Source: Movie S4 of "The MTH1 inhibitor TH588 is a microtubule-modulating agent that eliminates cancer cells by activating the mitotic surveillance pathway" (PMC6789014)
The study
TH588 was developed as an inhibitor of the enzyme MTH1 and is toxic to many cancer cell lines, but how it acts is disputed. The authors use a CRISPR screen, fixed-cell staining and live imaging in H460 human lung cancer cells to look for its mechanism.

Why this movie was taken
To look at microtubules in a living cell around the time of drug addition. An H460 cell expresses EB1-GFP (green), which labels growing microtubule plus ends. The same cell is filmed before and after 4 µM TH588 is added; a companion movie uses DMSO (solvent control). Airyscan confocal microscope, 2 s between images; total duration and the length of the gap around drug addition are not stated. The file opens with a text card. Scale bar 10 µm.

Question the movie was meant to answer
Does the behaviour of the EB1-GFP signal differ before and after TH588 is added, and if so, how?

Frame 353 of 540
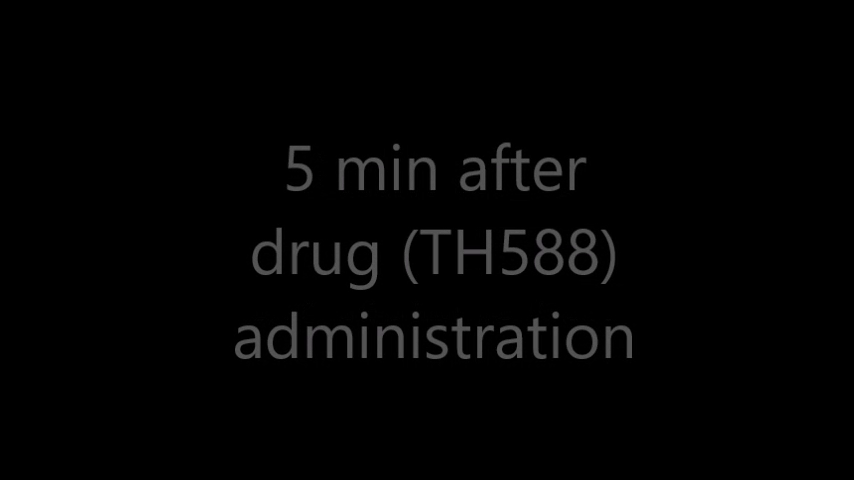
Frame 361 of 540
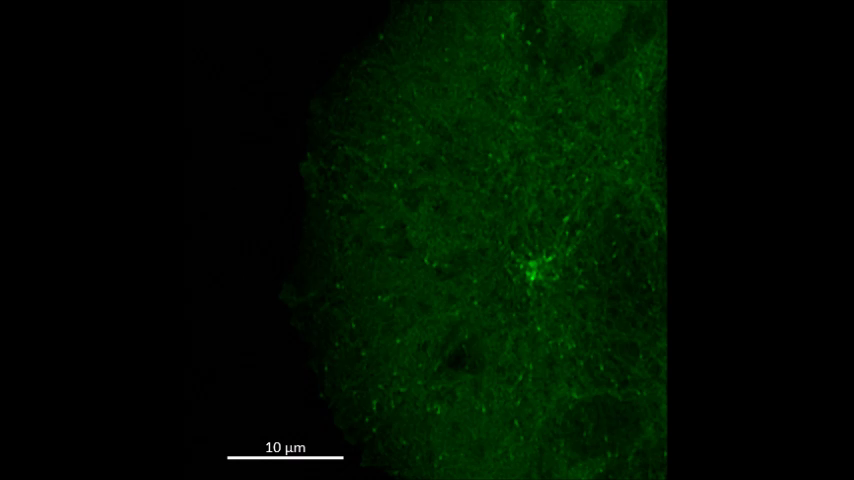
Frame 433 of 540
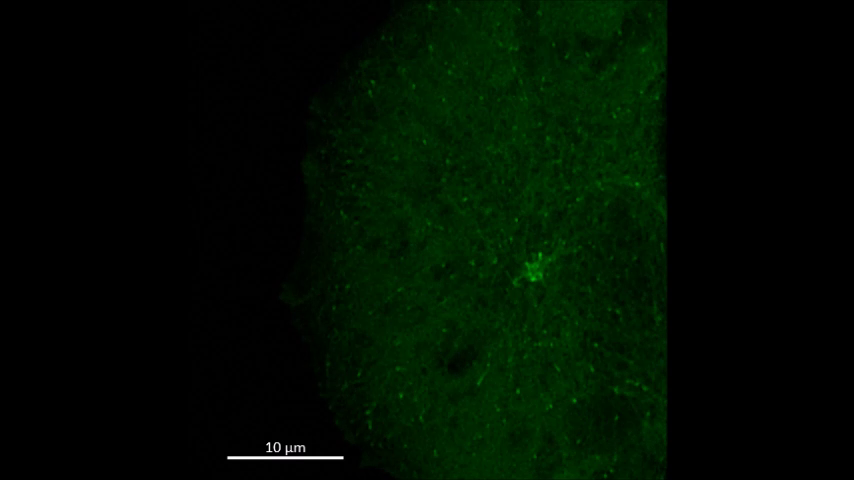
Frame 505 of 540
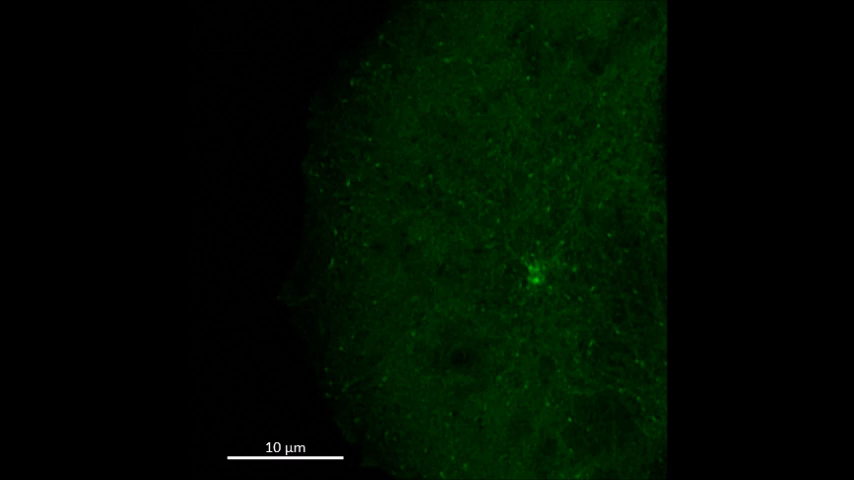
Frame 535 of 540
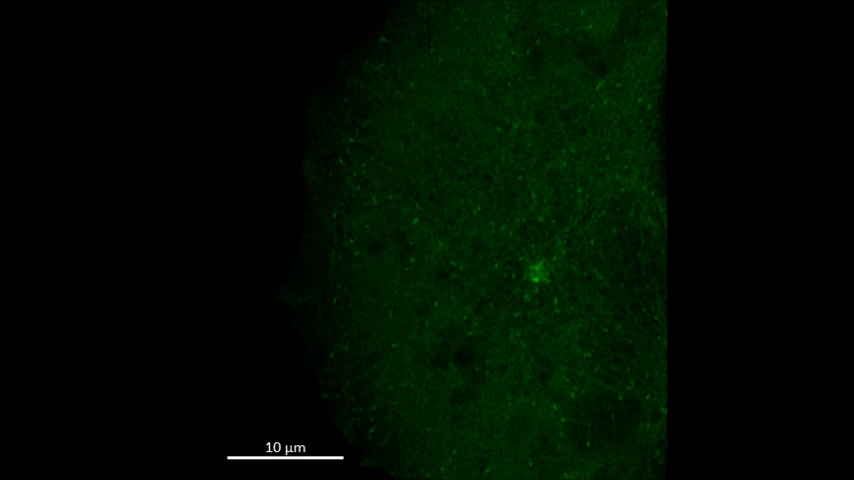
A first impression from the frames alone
Growing plus ends change from ~1 µm EB1-GFP comets to slow ~0.5 µm dots by five minutes in TH588. Seen: elongated comets fill the cell before the card; afterwards narrow dots and stubs dominate every image while cytoplasmic EB1-GFP stays bright. Tracking in the notes gives ~0.5 µm/s before and ~0.15 µm/s after. Established: comet length follows growth speed and EB-site lifetime. Inference: tubulin addition is partly braked within minutes, which is too early for slow damage through oxidised nucleotides to be the easy explanation.

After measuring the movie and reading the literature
TH588 turns microtubule comets into slow dots
In the one lung cancer cell filmed before and five minutes after the drug TH588, growing microtubule tips move about four times more slowly and their EB1 tails shrink to dots, while one solvent-treated cell does not change; the paper already reports the slowing, and shorter tails are what slower growth predicts.

Not testable here: repetition in a second TH588 EB1 cell, and EB1 movement in MTH1-knockout cells. Everything below is one TH588 cell and one DMSO cell.

Microtubules grow at their plus ends, and EB1 binds the freshly added stretch, so each growing end looks like a comet. The first reader saw comets become slow dots after TH588. That is correct in 1 of 1 cell.

There are 30 images before and 30 after a card reading '5 min after drug'. Typical comet length falls from 0.59 to 0.44 µm and aspect ratio from 2.0 to 1.4, with width unchanged at 0.29-0.30 µm. Every image after has a shorter median than every image before. The averaged tail shrinks from 0.29 µm to at most 0.12 µm, the resolution limit. Tracks slow from 0.58 to 0.15 µm/s against a scrambled null, though only 36 four-image tracks survive after the drug; a track-free outward correlation agrees, about 0.45 to 0.12 µm/s. Tips are braked, not stopped. The reader's '1 µm' describes the longest tenth of comets.

The DMSO cell keeps length, tail and tracked speed although it ends dimmer; its correlation speeds at longer lags drift down with wide intervals. Added dimming and noise leave length and speed in place, and blur lengthens spots. Focus, bleaching and handling are poor explanations. The tubulin film is compatible but weak.

The best account is slowed growth, with tail shortening as a consequence. The cause is not tested by the film. That TH588 acts on tubulin comes from purified tubulin. The argument against slow oxidised-nucleotide damage is the authors' own, backed by knockout cells for spindles only.

The paper plots the slowing in eight cells, about 0.87 to 0.29 µm/s, with DMSO flat, and shows kymographs. It does not measure comet length in what was read. Nocodazole shortens EB3 comets with slower growth, length scales with growth rate, and TH588 slows EB1 in U2OS cells. What remains new is a measured shortening under TH588 in one cell, which is an expected effect.

Against a simple length-speed rule, the DMSO cell is slower than the pre-drug TH588 cell (0.33 v 0.58 µm/s) yet as long-tailed (0.34 v 0.29 µm), and both films are slower than the paper's means. Comparisons between movies, and claims about cap lifetime, should not be drawn.

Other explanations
1. Focus shift or different optical plane after the field moved: about 4%. For: the field did move. Against: width unchanged, blur lengthens spots, speed falls fourfold. Axial position itself cannot be checked.
2. Bleaching or low signal: about 1%. Against: the DMSO 'after' segment is dimmer (background 22->18) yet keeps length and tracked speed; simulated dimming fails to reproduce the change.
3. Handling or solvent: about 2%. Against: DMSO film (1 cell) and the paper's DMSO bars unchanged.
4. Faster loss of EB1 sites or weaker EB1 binding in addition to slower growth: about 10%, not separable. It cannot explain the slowing; the tail after the drug is at the resolution limit.
5. Slow oxidised-nucleotide damage through MTH1: about 2%. Against: onset by 5 min; MTH1 knockout neither copies nor blocks the spindle effects. Not tested on EB1 movement.
6. Different frame interval between segments: about 2%. It cannot change shape within a still image.

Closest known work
Nearest: PMC6789014 (source, opened): same cell, same slowing, same speed-of-onset argument; does not measure comet length.
PMC8606533 (opened at passages): nanomolar nocodazole, HT1080 cells, EB3 comet length 1252 -> 525 nm with speed 329 -> 236 nm/s; same shape change, different drug.
PMC8657032 (opened at passages): U2OS EB1-GFP, 5 µM TH588, speed 0.68 -> 0.53 µm/s, more pausing, in vitro assembly inhibited; no comet length in passages read.
PMC4876372 (opened at passages): TH588 inhibits tubulin assembly in vitro; no comets in passages read.
PMC13322201 (opened at passages): EB1 comet length scales linearly with growth rate in interphase.
PMC4747180 (opened at passages): eribulin depletes EB1 comets and, at lower dose, slows growth.
Left as new: a measured shortening of EB1 comets in one cell under TH588.

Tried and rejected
Checks gave no output and were replaced by 11-12 and 17-18. Raw cross-correlation peaks sit near zero from static texture, so outward-minus-inward subtraction was used. The tracker without centrosome removal gives 0.08 µm/s after the drug, mixing near-static spots; both figures are reported. A cap-lifetime estimate (tail/speed 0.50 s before, 0.78 s after, about 1.0 s in DMSO) was rejected: the after value is resolution-limited and the two untreated cells already differ twofold. The fall in spot count was not claimed as a drug effect because DMSO counts also fall (after-segment 148 -> 126). The tubulin film's area and brightness changed between segments, so its small autocorrelation rise (0.32/0.27 -> 0.40/0.34, and no difference at one image lag) is not used as proof.

